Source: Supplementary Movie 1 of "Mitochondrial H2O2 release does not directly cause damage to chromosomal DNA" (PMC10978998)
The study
The authors make human cells produce hydrogen peroxide at a chosen place by expressing the yeast enzyme D-amino acid oxidase (DAAO), fused to a targeting tag, and giving it D-alanine. They compare production at nucleosomes and at the outer mitochondrial membrane, and test for DNA damage and effects on the cell cycle.

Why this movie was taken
It is the L-alanine control for a companion movie with D-alanine. Untransformed human RPE1-hTERT cells carrying DAAO at nucleosomes (H2B-mScarlet-I-DAAO) were filmed live in 10 mM L-alanine, the control for the DAAO substrate D-alanine. They also express the FUCCI cell cycle reporter, shown in false colour: blue is mKO2-CDT1 (G0/1 phase), green is mAG1-Geminin (S/G2 phase); overlap of the two displays as cyan. Single panel, 25.5 h in total, 102 frames, so about 15 min apart (calculated; no clock is visible in the frames seen). Scale bar 60 µm according to the description. The time between adding L-alanine and the first frame is not stated.

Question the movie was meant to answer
How do individual cells move through the cell cycle under the control treatment, and what happens to green cells over time?

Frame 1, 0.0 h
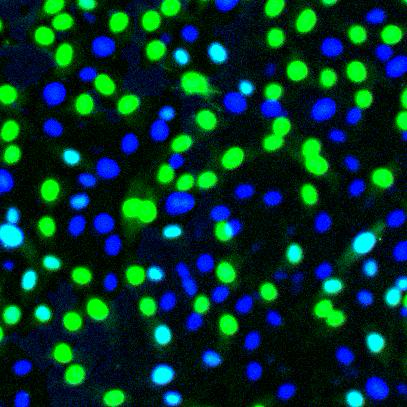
These RPE1 cells are cycling out of step with one another, as expected for a proliferating, untransformed population with its checkpoints intact. Two opposing degradation systems drive the FUCCI readout: SCF-Skp2 destroys the CDT1 reporter once S phase begins, and APC/C-Cdh1 destroys the Geminin reporter from late mitosis through G1. A cycling cell should therefore gain CDT1 in G1, carry both at G1/S, keep only Geminin through S/G2, then lose it at division.

DAAO, held at nucleosomes by H2B (not displayed here), makes hydrogen peroxide only from D-amino acids. L-alanine is not a substrate, so this movie tests whether Geminin-positive cells normally reach mitosis and return to G1 without a peroxide burst beside their DNA.

At this moment, CDT1-only and Geminin-only nuclei are equally abundant (about 60 each) and intermingled, with some 20 carrying both, so no single phase dominates. A few faint CDT1 nuclei are probably in early G1, still rebuilding the reporter, though weak expression would look the same. One apparent double-positive is just a CDT1 nucleus overlapping a Geminin neighbour. In one upper-centre cell Geminin fills an irregular cell body, which could mark nuclear envelope breakdown at mitotic entry; a weaker cytoplasmic halo in a few others may only reflect high expression. No cell is visibly separating into daughters, and one frame cannot separate cycling from arrest.

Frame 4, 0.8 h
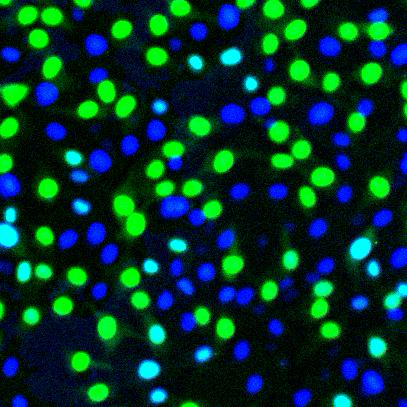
Some Geminin-positive cells are completing mitosis, so the S/G2 population is not blocked under L-alanine. The cell whose Geminin filled its irregular body at the start rounded up by 0.3 h, shrank, and had lost its signal by 0.8 h. This is what nuclear envelope breakdown, mitotic rounding and then APC/C-driven Geminin destruction would produce, so strong spread through the whole body is a sign of mitotic entry. A second Geminin cell, one of a neighbouring pair, dimmed and vanished by 0.5 h, probably the same exit. At the edge of the field another cell has just filled its angular body with Geminin, probably starting mitosis. The daughters cannot yet be identified, presumably because new G1 cells have little CDT1 reporter.

Meanwhile several double-positive nuclei shift gradually toward Geminin alone, as expected when CRL ubiquitin ligases clear CDT1 at S-phase entry. Most other cells only migrate without changing phase, which fits an interval that is short relative to the cycle.

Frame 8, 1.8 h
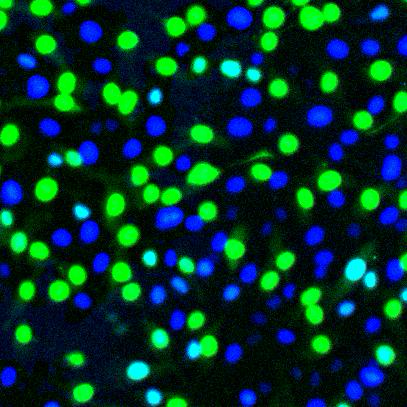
Mitosis is running briskly to completion under L-alanine, and its products can now be seen. At least four Geminin-positive cells exited in this hour. The clearest, in the upper part of the field, filled its angular body with Geminin at 1.0 h, was round by 1.3 h, split into two small dim daughters by 1.5 h and was dark by 1.8 h. A second, in the lower part, followed from 1.3 h and is now a faint pair of patches. Nuclear breakdown to Geminin loss thus takes about 30-45 min, implying that spindle checkpoint release and APC/C activation are not noticeably delayed.

The edge cell I suspected of entering mitosis also rounded and lost its signal, supporting that reading. New entrants replace these cells: several rounded up by 1.8 h, while one near the centre is still angular and full of Geminin. Rounding probably lags nuclear breakdown as adhesions let go.

S-phase entry continues too, as one double-positive cell became mainly Geminin-positive within the hour.

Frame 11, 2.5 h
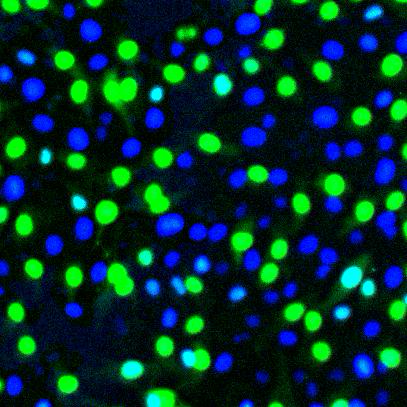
Mitotic exits come in a burst under L-alanine: about ten cells lost Geminin in these 45 min, against only a few in the hour before. Several cells that were round at 1.8 h all went dark by 2.0 h, followed by others at 2.3-2.5 h, so many cells were probably in late G2 together. The central cell that was angular and full of Geminin drew in its edges by 2.0 h and was dark by 2.3 h. A tailed cell near the upper left retracted, was round by 2.3 h and lost its signal by 2.5 h. Two other cells resolved into paired small, dim lobes, one at 2.0 h and one now. This is probably Geminin shared between separating daughters while APC/C destroys it.

Rounding does lag nuclear breakdown, as I suspected. One cell just left of centre filled its elongated body by 2.0 h, still had pointed ends at 2.3 h and was round only at 2.5 h. The nucleus probably opens before the adhesions have fully let go. In an upper-left pair, one partner is now spilling Geminin, likely the next to enter.

Several double-positive nuclei also became mainly Geminin-positive, so S-phase entry is replenishing this pool. CDT1-only nuclei changed little.

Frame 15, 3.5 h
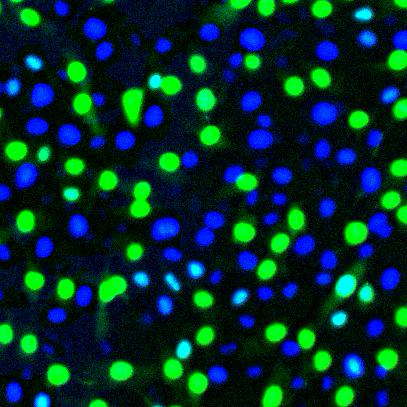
The predicted mitotic entry was correct. The spilling partner of the upper-left pair became angular by 2.8 h, round by 3.0 h and dark by 3.3 h. Its companion has now filled a wedge-shaped body, so the two entered about an hour apart. They may be sisters, though neighbours could coincide by chance.

At least three other cells lost Geminin, one through two faint patches at 2.8 h, which fits APC/C destroying the reporter as daughters separate. A right-hand cell took about 45 min from filling its body to going dark, so exit remains prompt. Two more cells were angular at 3.3 h and round by 3.5 h.

One double-positive cell on the right has kept a sharp nucleus with dim cytoplasmic Geminin all hour, so there my original guess of high expression still fits.

S-phase entry continues, with several double-positive nuclei losing CDT1 and a few CDT1 nuclei gaining Geminin. A faint CDT1 pair in the upper left moved apart and brightened slightly, probably early-G1 sisters rebuilding the reporter.

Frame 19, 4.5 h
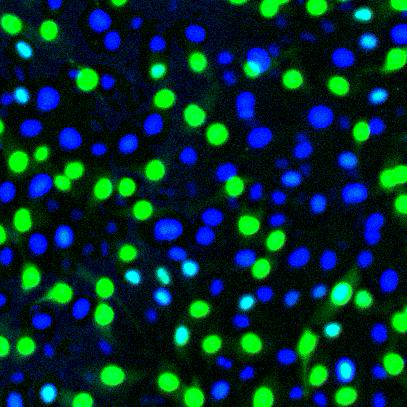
Mitosis keeps turning over under L-alanine. The wedge-shaped companion noted earlier rounded by 3.8 h, split into two dim patches at 4.0 h and was dark by 4.3 h, so its exit was as prompt as its neighbour's. A lower-left cell also passed through two dim patches, and at least two cells on the right lost Geminin. One went from angular to dark within about 30 min, leaving little room for a spindle-checkpoint delay.

Two upper-left neighbours entered about 30 min apart: the lower filled its tapered body at 3.8 h and was dark by 4.5 h, while the upper is now round. Three other cells have newly filled angular or tailed bodies.

S-phase entry is replacing them. Several double-positive nuclei have lost most of their CDT1, and a cluster of CDT1 nuclei on the right is slowly gaining Geminin, probably as APC/C-Cdh1 is switched off before S phase. The double-positive cell with cytoplasmic Geminin still has not divided, which further argues against mitotic entry there.

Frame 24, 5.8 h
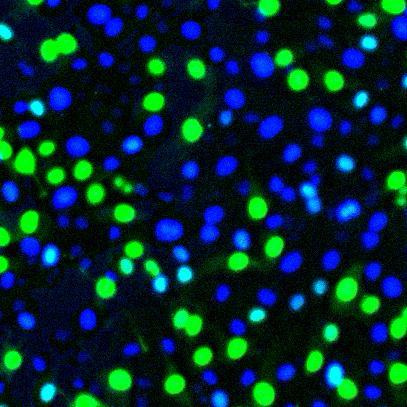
Mitotic exit remains prompt under L-alanine and may even be quickening: at least eight Geminin cells went dark in this interval. The round upper-left cell dimmed by 4.8 h and was gone by 5.0 h. A central cell filled a long, pointed body at 5.0 h, was round at 5.3 h, small and dim at 5.6 h, then dark. Another, further left, has just become two small lobes, probably separating daughters. No visible mitotic cell stalls, which argues against a persistent spindle checkpoint.

In the lower left, two neighbours exited almost together. Nearby, one of a stacked pair rounded and went dark by 5.8 h. Its partner kept long, thin processes until 5.6 h and is now round; these are probably retraction fibres or tails still anchored as the body draws in.

The double-positive cell with cytoplasmic Geminin has lost most of its CDT1 without dividing. It therefore entered S phase, so its cytoplasmic signal was not mitotic entry. Several other double-positive nuclei made the same switch.

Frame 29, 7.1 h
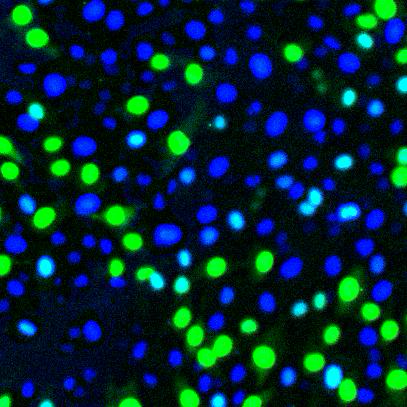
Cells in L-alanine keep clearing G2 through mitosis: at least eight more lost or nearly lost Geminin. An upper-right cell shows the whole sequence, flooding its angular body at 6.3 h, rounding by 6.8 h and leaving two dim patches now. A central cell kept a long process at 6.3 h, was round by 6.8 h and has likewise become two faint patches. The small lobes I read as separating daughters were dark by 6.1 h, as expected if APC/C finishes Geminin destruction around cytokinesis. This pace resembles the last interval, so my suggestion of quickening is not supported.

A central cell and a large right-hand cell held sharp Geminin nuclei with dim cytoplasmic signal throughout, so a weak halo alone does not mark mitotic entry. New angular or tapered entrants appear on the left.

Several CDT1 nuclei, especially near the centre, have gained Geminin, while some double-positive nuclei have lost CDT1. Meanwhile, some faint nuclei have strengthened in CDT1, probably recent daughters progressing through G1.

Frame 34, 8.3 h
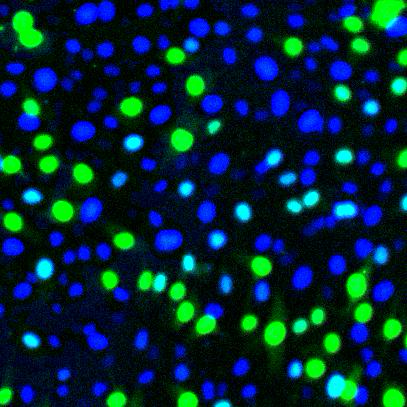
Cells in L-alanine keep entering and leaving mitosis without visible delay, and at least six lost Geminin in this interval. Four tightly grouped Geminin cells in the lower centre show that neighbours still divide on their own schedules. One flooded its angular body at 7.3 h, was round by 7.6 h and had gone dark by 7.8 h. A second filled at 7.6 h, was round by 7.8 h, dim at 8.1 h and dark now, while the other two stayed in S/G2. A nearby cell rounded at 7.8 h beside thin Geminin-containing fragments, probably remnants of its processes, then almost vanished by 8.3 h. Two tapered left-hand entrants also rounded and went dark.

Replacement entrants continue: a large upper-right cell has just flooded its body. The large central and right-hand cells kept their halos without dividing, supporting my earlier caution.

Several double-positive nuclei lost CDT1, and others gained Geminin, so S-phase entry still replenishes the pool.

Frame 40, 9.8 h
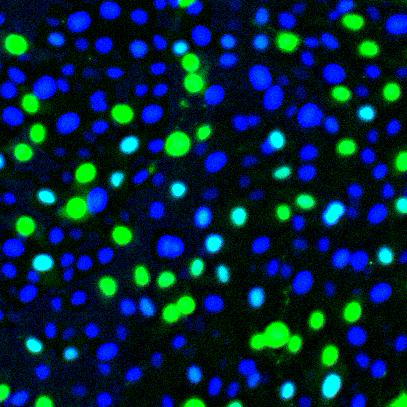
Cells in L-alanine keep completing mitosis, with at least six Geminin losses, but one cell is now slower than the rest. Just right of lower centre, a cell flooded its angular body at 8.6 h, was round by 9.1 h, formed two dim patches at 9.3 h and was dark by 9.6 h. A right-hand cell split into two brighter lobes at 9.6 h before going dark, probably a slightly earlier stage of Geminin destruction.

By contrast, a large lower-centre cell filled its long spindle-shaped body at 8.8 h, rounded by 9.3 h, and still retains Geminin an hour after flooding. It may be satisfying its spindle checkpoint slowly. Beaded trails mark where its processes withdrew.

The central haloed cell has also entered mitosis, flooding long processes by 9.3 h and rounding now. Its halo preceded entry by hours, so it may reflect G2 Geminin build-up or high expression.

Several double-positive nuclei lost CDT1, and some CDT1 nuclei gained Geminin, so S-phase entry continues.

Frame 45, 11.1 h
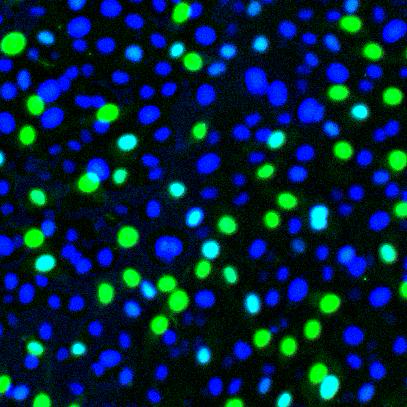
The slow lower-centre cell has finally left mitosis, so L-alanine cells can experience a delay without becoming trapped. It kept its Geminin until 10.6 h, left two very faint patches at 10.9 h, about 2 h after flooding, and a pair of small CDT1-positive bodies at 11.1 h, so it probably divided. Late spindle-checkpoint satisfaction is the likely cause, though chromosome attachment is not visible here. In other RPE1 work, mitoses longer than about 60 min lead p53 to stop the daughters in G1 (PMC12316910), so this pair may not cycle on.

At least five others exited promptly. Left of centre, a cell flooded its pointed body at 10.1 h, was round by 10.4 h, became a dim two-lobed form at 10.6 h and was dark by 10.9 h. The neighbour above it remains in S/G2; its apparent double-positive patch is overlap with a CDT1 nucleus. The haloed central cell lost Geminin by 10.4 h, confirming that its flooding was mitotic entry.

Three new entrants are now round, including a large upper-left cell that flooded at 10.9 h. One kept a thin process for about half an hour while rounding. Several double-positive nuclei also cleared CDT1, so S-phase entry continues.

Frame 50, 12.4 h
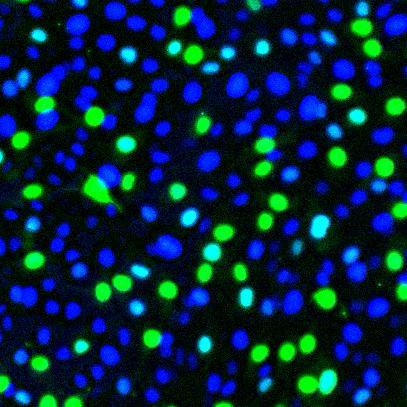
Cells in L-alanine are still leaving mitosis promptly, while a larger group crosses from G1/S into S phase. All three round cells from the last frame exited: the lower-centre one was nearly dark by 11.4 h, the left-of-centre one passed through two dim patches at 11.4 h, and the large upper-left one was dark by 11.6 h, about 45 min after flooding. A fourth, at the left, ran the whole course here, flooding its spindle-shaped body at 11.6 h, rounding by 11.9 h with a thin beaded process behind it, and dark by 12.4 h. The 2 h delay seen earlier therefore did not recur in these cells.

New entrants follow. The Geminin cell overlapping a CDT1 nucleus has flooded its tapered body after about an hour with a faint halo, and a lower-right cell flooded at 12.1 h and is now rounding.

At least five double-positive nuclei became mainly Geminin-positive, including the left cell's immediate neighbour, and several CDT1 nuclei gained Geminin. S-phase entry thus replaces the exits, with no sign of G1 arrest across the population.

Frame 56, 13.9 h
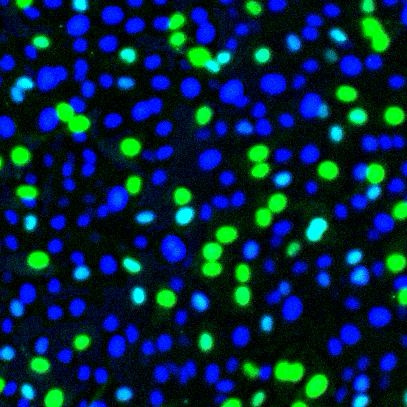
The cells in L-alanine keep dividing promptly, and neighbours sometimes do so almost together. In the lower left, two adjacent Geminin cells flooded their angular bodies by 13.1 h, rounded by 13.4 h and were both dark by 13.6 h. They may be sisters with matched cycles, though chance remains possible. The tapered cell beside the large CDT1 nucleus rounded fully by 12.9 h and was dark by 13.1 h; the lower-right entrant had gone dark by 12.9 h. A lower cell flooded at 13.1 h and lost its Geminin by 13.9 h. Its brief double-positive look was overlap with a CDT1 neighbour.

New entrants follow: a left-edge cell flooded at 13.6 h and is already round, while another near the upper centre is spilling Geminin.

Meanwhile, at least six double-positive nuclei, from the upper left to the lower right, became mainly Geminin-positive, as CDT1 clearance in S phase predicts. Several CDT1 nuclei gained Geminin, so G1 cells continue to feed S phase.

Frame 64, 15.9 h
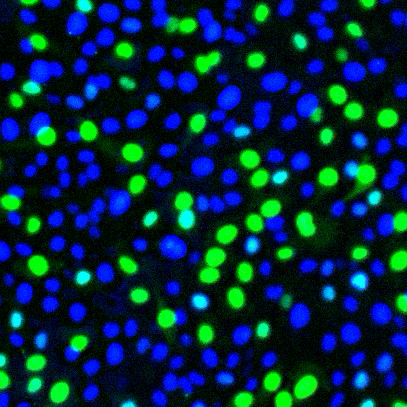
Cells in L-alanine now enter S phase faster than they visibly leave mitosis, so the Geminin-positive pool is being replenished. Nearly twenty double-positive nuclei became mainly Geminin-positive, including the two beside the upper-centre mitotic cell and a large two-lobed nucleus right of centre. That last cell cleared CDT1 mostly after 15.1 h and is perhaps binucleate, though two overlapping nuclei would look alike.

Mitotic exit continues: the left-edge cell shrank by 14.1 h and was dark by 14.6 h, as was the upper-centre cell. The two large upper-right cells lost their signal an hour or so apart. Such few exits may be chance in an unsynchronised population, since no rounded cell is stuck.

In the upper left, two Geminin cells separated with faint Geminin-filled processes but did not divide, so this looks like migration in S/G2. A right-hand cell had an equally faint tail until 15.7 h, but its tail has just filled more strongly while the nucleus is still distinct, so it may be starting mitosis instead. One upper nucleus dimmed without visible rounding; a missed mitosis, focus or Geminin loss without division could explain it.

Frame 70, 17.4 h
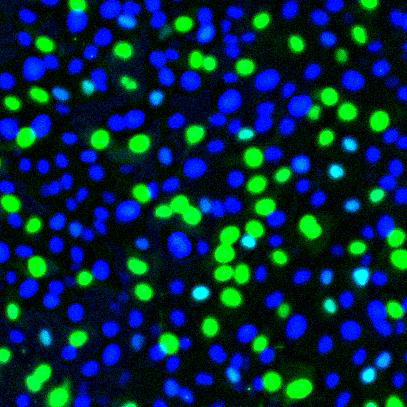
Cells in L-alanine are again dividing promptly while others enter S phase. The tailed right-hand cell was indeed entering mitosis: it flooded by 16.2 h, drew in its process, was rounded by 16.4 h, shrank to a dim bar at 16.7 h and was dark by 16.9 h. Its neighbour flooded an angular body at 16.4 h, rounded, and was dark by 17.2 h. Two lower-edge cells also flooded and then disappeared, probably by division, and a large lower-left cell is now spilling Geminin.

A tail alone remains ambiguous: a lower-centre cell advanced along its process and kept its Geminin nucleus.

Well over a dozen double-positive nuclei became mainly Geminin-positive, nearly as many as in the last interval, and several CDT1 nuclei gained Geminin, two of them on the right. The two-lobed nucleus moved as one unit within a shared halo, favouring one binucleate or lobed cell over chance overlap.

An upper nucleus, probably the one already dimming, faded further without flooding or rounding. It took about 1.5 h to go from full to faint Geminin, whereas mitotic cells make that drop within about 15 min. Such slow loss makes a missed mitosis unlikely; Geminin destruction without division or focus drift remain possible.

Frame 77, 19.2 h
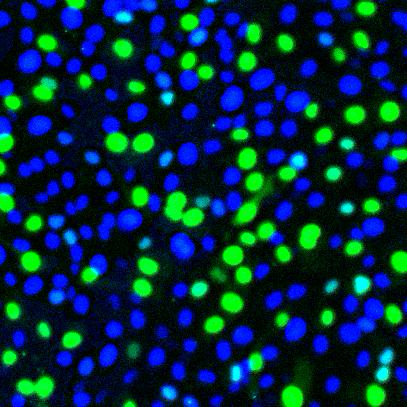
The cells in L-alanine keep cycling, with at least seven Geminin losses and no visible mitotic arrest. The lower-left cell flooded its body by 17.7 h, rounded by 17.9 h and was dark by 18.2 h. An upper-centre cell rounded and passed through dim remnants on a similar schedule, and an upper-right cell flooded at 17.7 h and was dark by 18.7 h. Below centre, a cell flooded at 18.7 h and is now faint patches, probably separating daughters. Two new entrants follow: one of the lower-left pair is rounding after flooding, and a central cell has filled a long, tapered body.

About six double-positive nuclei became mainly Geminin-positive. Three others, once mostly CDT1-positive, are now dim with weak Geminin, suggesting that CRL ligases cleared CDT1 before much Geminin had accumulated. A dim nucleus can therefore mark early S phase, though the upper nucleus that faded from Geminin-only does not fit that. The two-lobed cell stays in S/G2.

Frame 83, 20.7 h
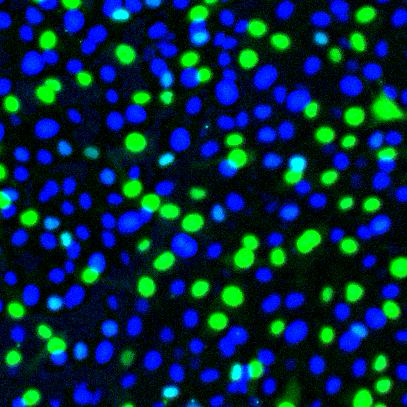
Mitosis and S-phase entry are both running strongly in L-alanine: at least seven Geminin cells went dark, and none stayed visibly stuck. The tapered central cell rounded by 19.7 h, trailing thin processes, and was dark by 20.2 h. Its neighbour just above rounded by 20.2 h and was dark by 20.7 h. A left-hand cell flooded at 19.4 h and was gone by 20.5 h, and the rounding partner of the lower-left pair had vanished by 19.7 h. Two right-hand cells follow: one flooded at 20.2 h and is now round, while another has just filled an angular body.

About a dozen double-positive nuclei became mainly Geminin-positive, including the adjacent pair at lower right. Dim, weakly double-positive nuclei near the centre gained Geminin as CDT1 disappeared, supporting their early S-phase reading.

A two-lobed Geminin shape left of centre separated into two nuclei that kept Geminin, so this was migration of overlapping cells, not division. The right-hand two-lobed nucleus still moves as one unit.

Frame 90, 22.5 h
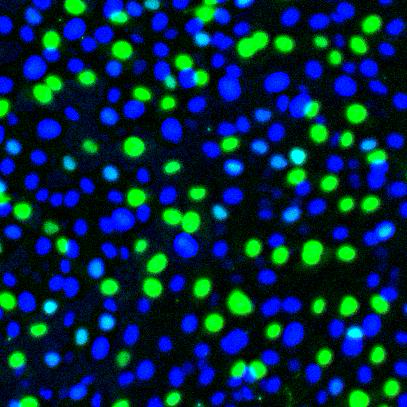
Cells in L-alanine keep passing through mitosis, with at least six Geminin losses. The two right-hand entrants went dark, the round one by 21.0 h and the angular one by 21.7 h after rounding. A central cell flooded a long process at 21.0 h, was drawing in at 21.2 h and left only dim patches at 21.7 h. The larger lower-left partner began filling its processes at 21.0 h, had flooded its body by 21.2 h and was dark by 22.2 h, an hour later, slightly slower than most; its neighbour stayed in S/G2. Of two touching cells left of centre, one flooded at 21.0 h and only one remained by 22.0 h, probably the non-mitotic neighbour. New entrants have flooded in the lower centre and at the upper edge.

About eight double-positive nuclei became mainly Geminin-positive, and several CDT1 nuclei, particularly right of centre, gained Geminin, so G1 cells still supply S phase. The joined upper Geminin pair formed when separate cells migrated together, not by division. The two-lobed cell has become more compact but remains Geminin-positive, so mitotic entry is only a possibility.

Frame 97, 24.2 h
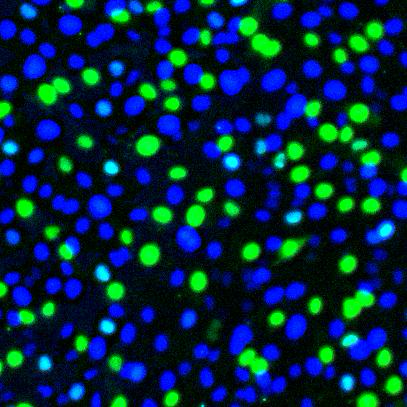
Cells in L-alanine are still completing mitosis late in the film, with at least seven Geminin losses or near-losses. The suspected entry of the right-hand two-lobed cell was real: it flooded an angular body and long processes by 23.0 h, drew in beside its neighbour and was dark by 24.0 h, leaving two very faint patches that are probably its daughters. Its shape, whether binucleate or lobed, did not prevent mitosis.

Below left of centre, the lower of two neighbours flooded at 23.2 h, rounded and was dark by 24.0 h; the upper has since elongated and rounded, probably entering in turn. A lower-centre cell has become two dim patches, as expected during Geminin destruction at separation, and two upper-left cells also went dark. A large left-of-centre cell is rounding after flooding, and a right-hand cell has just filled a tapered body.

About seven double-positive nuclei became mainly Geminin-positive, and several CDT1 nuclei gained Geminin, so S-phase entry still refills the pool. The upper Geminin group merely rearranged by migration.

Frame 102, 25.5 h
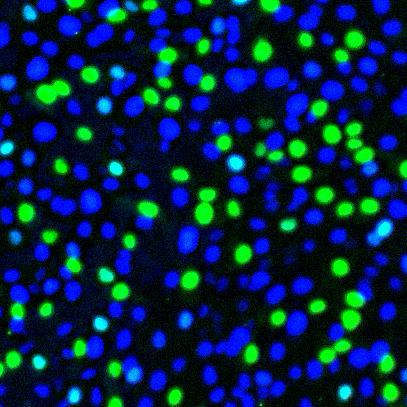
Cells in L-alanine still leave mitosis promptly at the end of the film, with about ten Geminin losses and no visibly trapped cell. The large left-of-centre cell was a dim bar by 24.7 h, then dark; the tapered right-hand cell drew in its process and was dark by 25.0 h. Another right-hand cell flooded at 24.5 h, rounded by 25.0 h and is now dark. One of the lower-centre pair flooded a long process at 24.7 h and has vanished beside its still-positive neighbour. In the upper Geminin group, one cell became angular at 24.5 h, rounded at 24.7 h, dimmed and is now dark, another mitotic exit. The other two, already overlapping, now share one outline; they may lie over each other, or one may have been lost unseen. New entrants are one rounding at upper right and probably one of the upper-left pair.

About six double-positive nuclei became mainly Geminin-positive, while a faint CDT1 pair below centre strengthened, probably early-G1 sisters.

Across 25.5 h, Geminin cells typically divided and were replaced from G1, so L-alanine imposed no evident population-wide arrest.

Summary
RPE1 cells in L-alanine moved through the FUCCI cycle without synchrony at the single-cell level. G1 cells with CDT1 gained Geminin, passed through a double-positive stage, then kept Geminin alone, as expected when APC/C-Cdh1 switches off and CRL ligases clear CDT1 in S phase. Cells followed from Geminin gain to loss took about 14 h (11-20 h). At mitosis, Geminin flooded the cell body, the cell rounded, sometimes became two dim patches, and went dark, typically about 45 min after flooding. This fits nuclear envelope breakdown followed by APC/C-driven Geminin destruction. Faint pairs of small CDT1 nuclei then appeared at several division sites, often an hour or more later. One cell took about 2 h (8.8-10.9 h) but still exited.

The population also shifted in a partial wave. Losses of Geminin peaked at 2-6 h. Geminin-only nuclei fell from about 63 at 0 h to 36 at 10.6 h as mitoses outpaced replacement, then returned to about 65 by 17-18 h as many G1 cells entered S phase. Their share fell from 43% to 17% and recovered only to about 26%, because visible nuclei rose from about 147 to 243 and CDT1-only nuclei from 61 to 165. Many of the new CDT1 nuclei were small, consistent with daughters accumulating in G1. Divisions and S-phase entries were still occurring at 25.5 h.

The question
Under L-alanine, nearly all Geminin cells whose fate could be followed entered mitosis and lost Geminin promptly, and new ones arose from G1. Every Geminin cell present at the start that stayed traceable in view had lost it by about 14.4 h. Nearly 100 losses were followed, close to the gain in nuclei, as expected if most exits gave two cells, though migration also changes the count. Clear sequences run from 1.0-1.8 h, 6.3-7.1 h and 11.6-12.4 h. S-phase entry is densest from 13.9-17.4 h.

The movie answers the question for Geminin cells' fate, but only partly for complete cycles: daughters were faint and no cell was followed from one division through the next. It shows no population-wide arrest, but cannot exclude arrest in a minority. In the D-alanine companion movie, Geminin instead usually faded over about 1-2 h without flooding the cell, CDT1 nuclei accumulated, and nuclear number did not rise. That movie starts with a larger Geminin share (about two thirds), so the two fields are not matched at their first frame.

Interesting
1. A subset may be arrested in G1. At least a dozen CDT1 nuclei, mostly large and including the very large one near the centre, stayed CDT1-only from 0 to 25.5 h. I am fairly sure of this, less of the cause: they could be tetraploid, senescent or quiescent. Similar nuclei are present in the D-alanine movie from its first frame, so they are not peculiar to L-alanine. In mouse immune cells, quiescent G0 cells carry high CDT1 reporter (PMC3774768). DNA content, p21 and EdU would test this. The 2 h mitosis may add to this pool, since RPE1 mitoses beyond about 60 min can arrest daughters through p53 (PMC12316910); tracking its daughters would show.

2. The Geminin pool fell and recovered, suggesting partial synchrony, perhaps from plating or medium change. I am sure of the dip, unsure of its cause. Repeated fields with different plating times and without alanine would separate handling from chance.

3. Geminin may sometimes be lost without mitosis even in the control. One upper nucleus faded between about 15 and 18 h without flooding or rounding. It took about 1.5 h to go from full to faint, while almost all other losses took 15 min or less, and this pace matches the fading seen in D-alanine. In other RPE1 work, p21 and APC/C drive such slow G2 destruction after DNA damage, producing G1-like cells that never divided (PMC12316910). Confidence is moderate for slow loss and low for its cause, since focus drift or cell death remains possible. Three-dimensional imaging with a DNA marker and p21 reporter, with and without p53, would test it.

